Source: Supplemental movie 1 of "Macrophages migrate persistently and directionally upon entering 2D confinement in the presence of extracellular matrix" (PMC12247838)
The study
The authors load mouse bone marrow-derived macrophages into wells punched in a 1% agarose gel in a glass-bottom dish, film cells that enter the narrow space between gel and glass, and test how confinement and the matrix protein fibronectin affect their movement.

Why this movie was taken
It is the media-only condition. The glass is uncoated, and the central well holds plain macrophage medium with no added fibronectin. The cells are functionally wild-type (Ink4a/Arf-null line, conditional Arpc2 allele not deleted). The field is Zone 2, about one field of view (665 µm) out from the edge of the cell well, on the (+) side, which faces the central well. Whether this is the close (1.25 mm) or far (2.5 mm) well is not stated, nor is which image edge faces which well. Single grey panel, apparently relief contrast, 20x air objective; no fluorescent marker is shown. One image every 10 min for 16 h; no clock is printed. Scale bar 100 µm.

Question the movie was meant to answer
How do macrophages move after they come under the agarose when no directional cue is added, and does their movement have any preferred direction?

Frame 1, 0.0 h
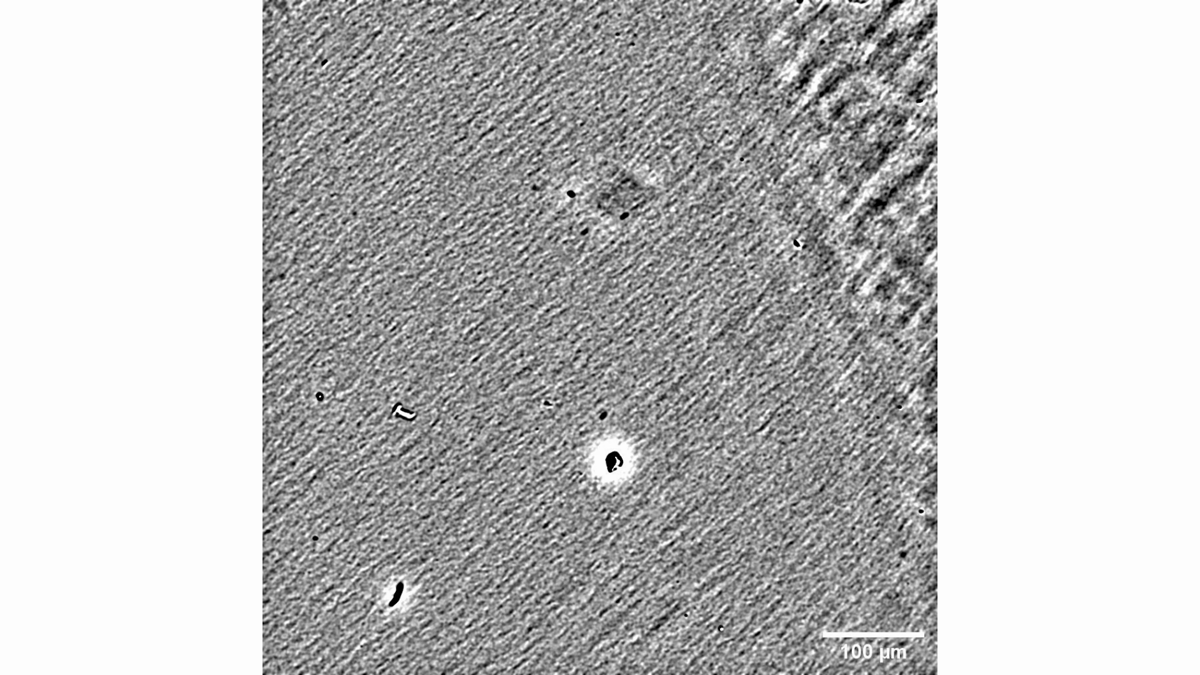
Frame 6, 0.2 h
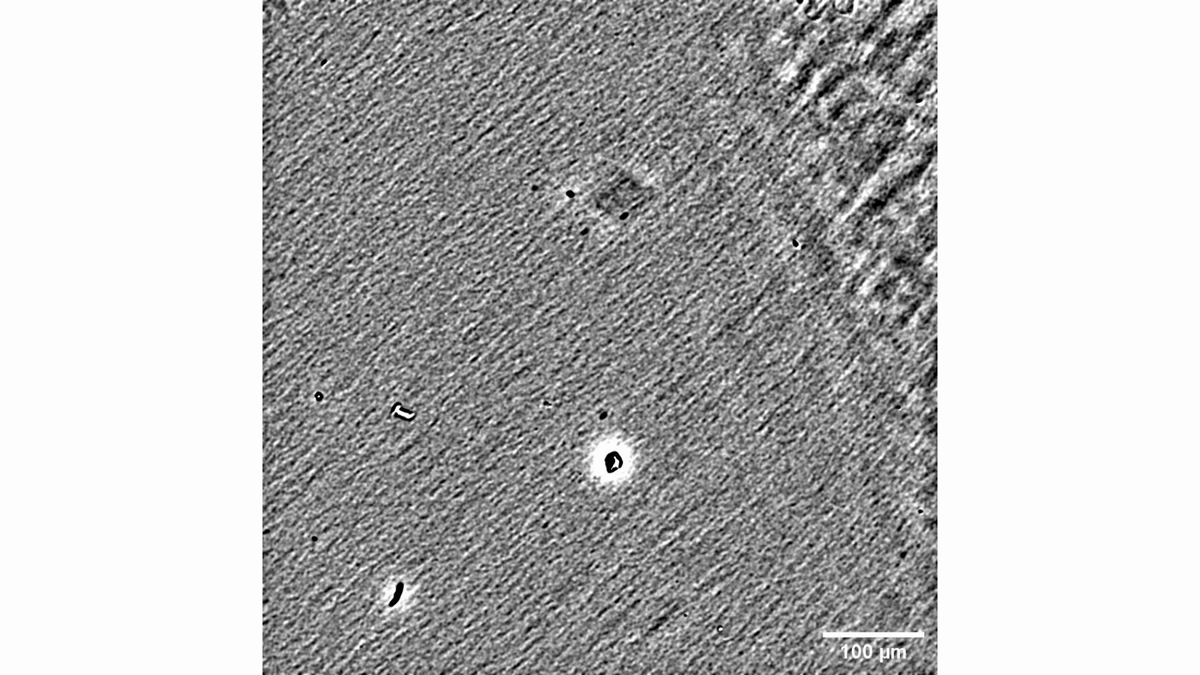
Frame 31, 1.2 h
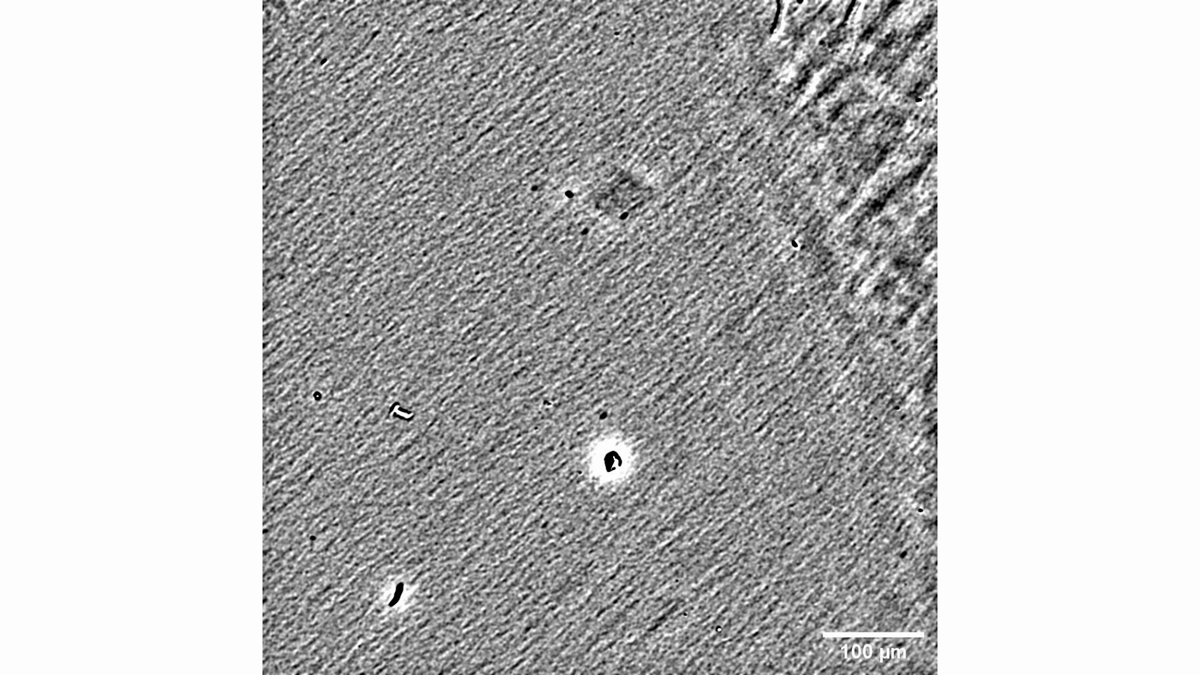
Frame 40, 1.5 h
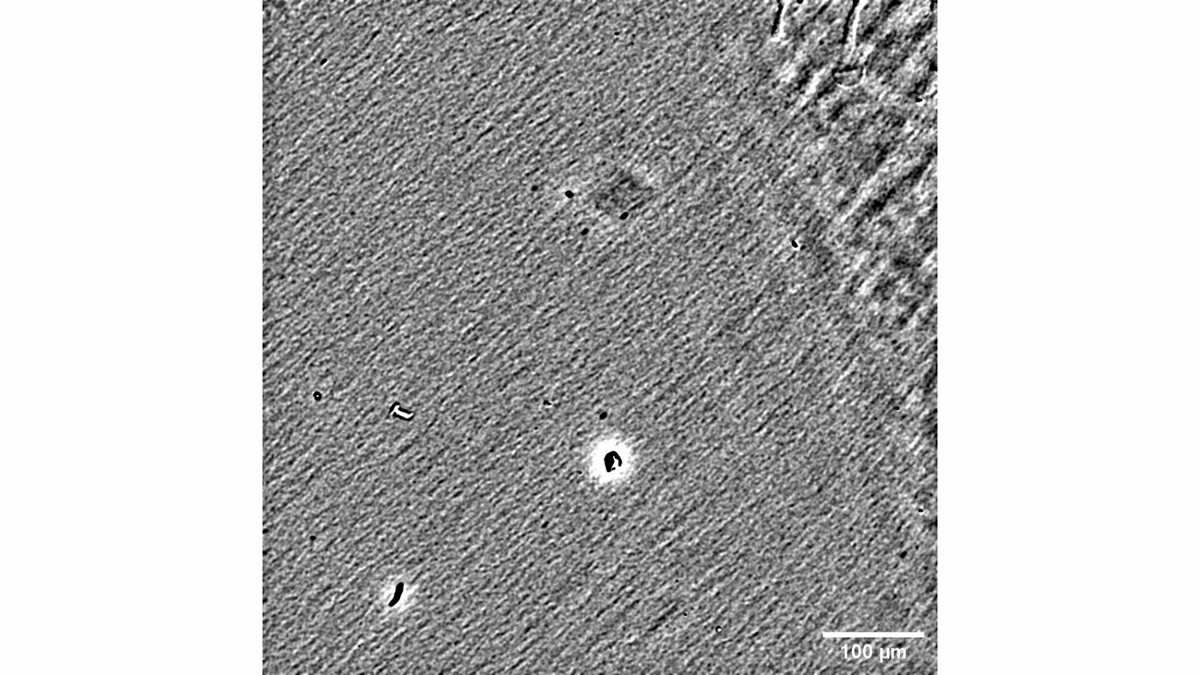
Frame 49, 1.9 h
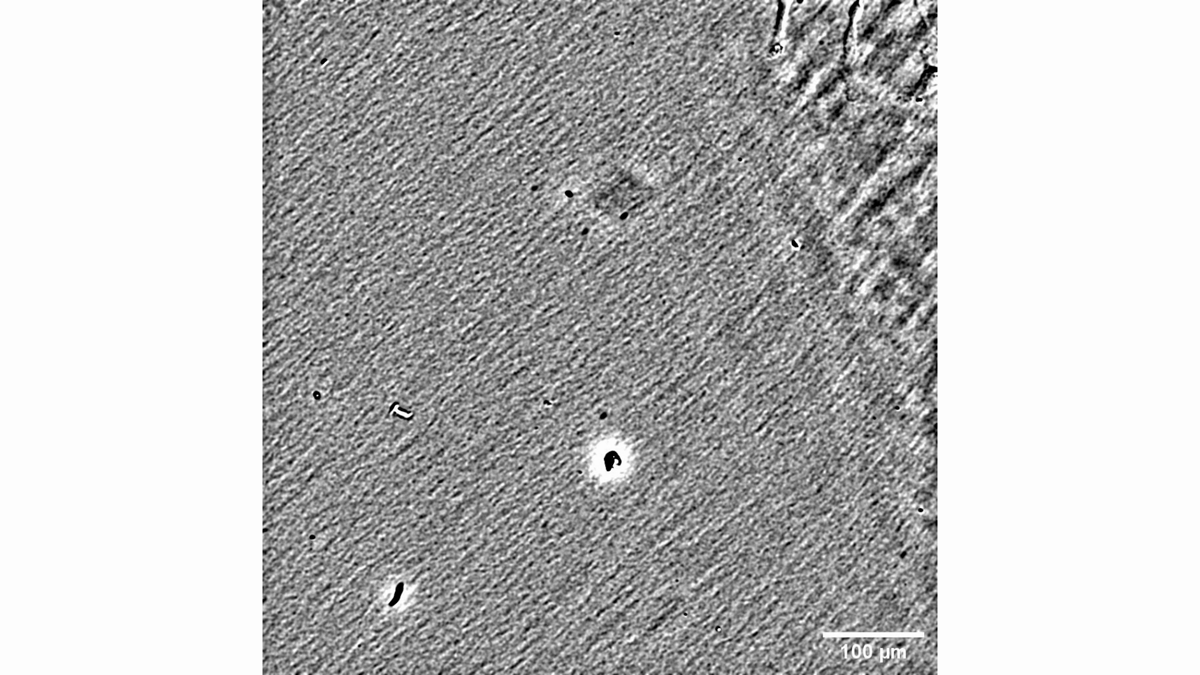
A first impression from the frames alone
Particles called fixed drift by different amounts, so the gel may be creeping over the glass. Seen, by coarse reading: over 16 h the haloed body, the small T-shaped object and the far-side dot shift by roughly 10-20 µm, mostly away from the invaded side. The elongated body near the far corner, a particle at the edge of the granular patch and a dot beside the haloed body barely move. The particle later carried by the branched cell also drifts by several µm before it is touched. Stage drift would move everything equally. Inference: some objects may be attached to the agarose and others to the glass, so the roof of the gap slides slowly. The cause could be gel drying or relaxation, or cells wedging in. This would make the gap a slowly sheared, changing space, and would show which surface each particle sits on.

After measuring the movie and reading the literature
The agarose roof probably slides over the glass
In the main movie six particles moved together about 18 micrometres in 16 hours relative to four others in the same dish, so the agarose roof above the macrophages probably creeps slowly across the glass, while six other 'fixed' specks behave as dirt in the microscope.

Three things could not be tested: the height of each particle, gel motion without cells, and any effect on cells. What follows is about relative motion in the image plane.

Macrophages in this assay crawl between glass and a 1% agarose gel. The first reader saw that debris drifts unequally and suspected a sliding gel. The unequal drift is real, but the chosen reference objects were wrong. The elongated body, the dot beside the haloed body and the granular-patch dot belong to six specks that recur at the same camera position in five of five movies. They are dirt in the light path and would make ordinary stage drift look like creep.

A better reference came from stage jitter, which moves everything in the dish together. Selecting tracks by vertical jitter alone, without looking at displacement, kept four of four static particles, four of six drifters and none of six dirt specks in the main movie. The two drifters that failed are a noisy T-shape and a faint dot. The six drifters moved 18 µm relative to the four static particles in 16 h, and the fine background texture moved with them.

Movie 6 is the strongest repeat. The same selection kept 24 of 24 sample tracks and none of eight dirt specks; 18 drifters and five static particles parted by 24 µm while sharing about 26 µm of stage drift. One track fits neither class. Movie 3 repeats with three against three. Movie 2 is only probable, because the jitter test let one dirt speck through and the static set was chosen by displacement. Movie 7 has one clean reference.

The simplest inference is that drifters sit in the gel and static particles on the glass. Displacement varies across the field in the main movie (p=0.008, n=6) and movie 6 (n=18), as in a soft solid, but not significantly in movies 2 and 7, and the static sets are too small for comparison. Compact images make a focus effect unlikely, though not excluded.

The cause is untested. Movie 6 slows from 3.75 to 0.6 µm/h, like relaxation, but the main movie starts slowly and peaks at 2-4 h. Direction does not follow invasion in three movies, which argues against cells pushing the gel along.

The source text, Figs. 1-3 and supplementary pages 1-4 do not report this. The nearest opened paper treats whole-field stage jitter. Creep is roughly 25-50 times slower than the cells, so the paper's conclusions should stand. It is a modest technical caution.

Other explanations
(a) Stage drift plus camera dirt. True for 3 of 3 objects the first reader named as barely moving that can be identified securely (elongated body, dot beside haloed body, granular-patch dot). Fails for 4 of 4 static particles, which jitter with the dish; in movie 6, 5 static and 18 drifting tracks share about 26 µm in y but part by 24 µm in x; one rigid motion leaves 6-7 µm residual in main and movie 6. 0.04.
(b) Focus change under oblique contrast displacing objects at different depths. Dots and T-object stay compact, though dot areas change by up to about 30% and there is no z-stack. 0.05.
(c) Drifters loose in a liquid film. Disfavoured by co-moving texture and coherent displacement. 0.06.
Cause rivals: cells pushing the gel, 0.15 (seen by timing and direction only: away from cells in main, toward in movie 6, across in movie 2; local pushing not excluded); drying against relaxation, not separable.

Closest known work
Nearest opened: PMC11355451 (opened at keyword passages): multi-position time-lapse produces frame jitter and stage drift, corrected as whole-field motion. Same: the shared jitter used here. Different: no gel moving against its dish in the passages read. PMC5430824 (opened at keyword passages): cells under agarose spots on glass; passages do not measure gel motion. PMC12247838 (opened): the source, does not report it. Abstract only: PMC6958526 (poroelastic relaxation under an indenter), PMC11538219 (macrophages growing in agarose). What is left as new: particle-based measurement of agarose creep in this under-agarose assay. Hydrogel creep itself is established knowledge, and title/abstract search would miss technical remarks.

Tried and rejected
Updating-template tracking gave false half-speed drifts, including (551,403); rejected, the template followed the background. 'All static objects are dirt' rejected by the jitter test. Automatic detection found 0 tracks in the noisy main movie, so seeds are by hand. My earlier statement that gradients exist only in the moving class is withdrawn: the comparison set is too small. Other adverse results: x jitter does not separate classes well; dirt (412,283) shows some y-jitter correlation with drifters, 0.40-0.50 in a check but 0.29; movie 2 elongated dirt correlates at 0.64-0.69, so jitter is unreliable there; tracks fitting neither class in movies 2, 3, 6 and 7 (some may be cell material); exponential fit of the main movie unconstrained (26 h).

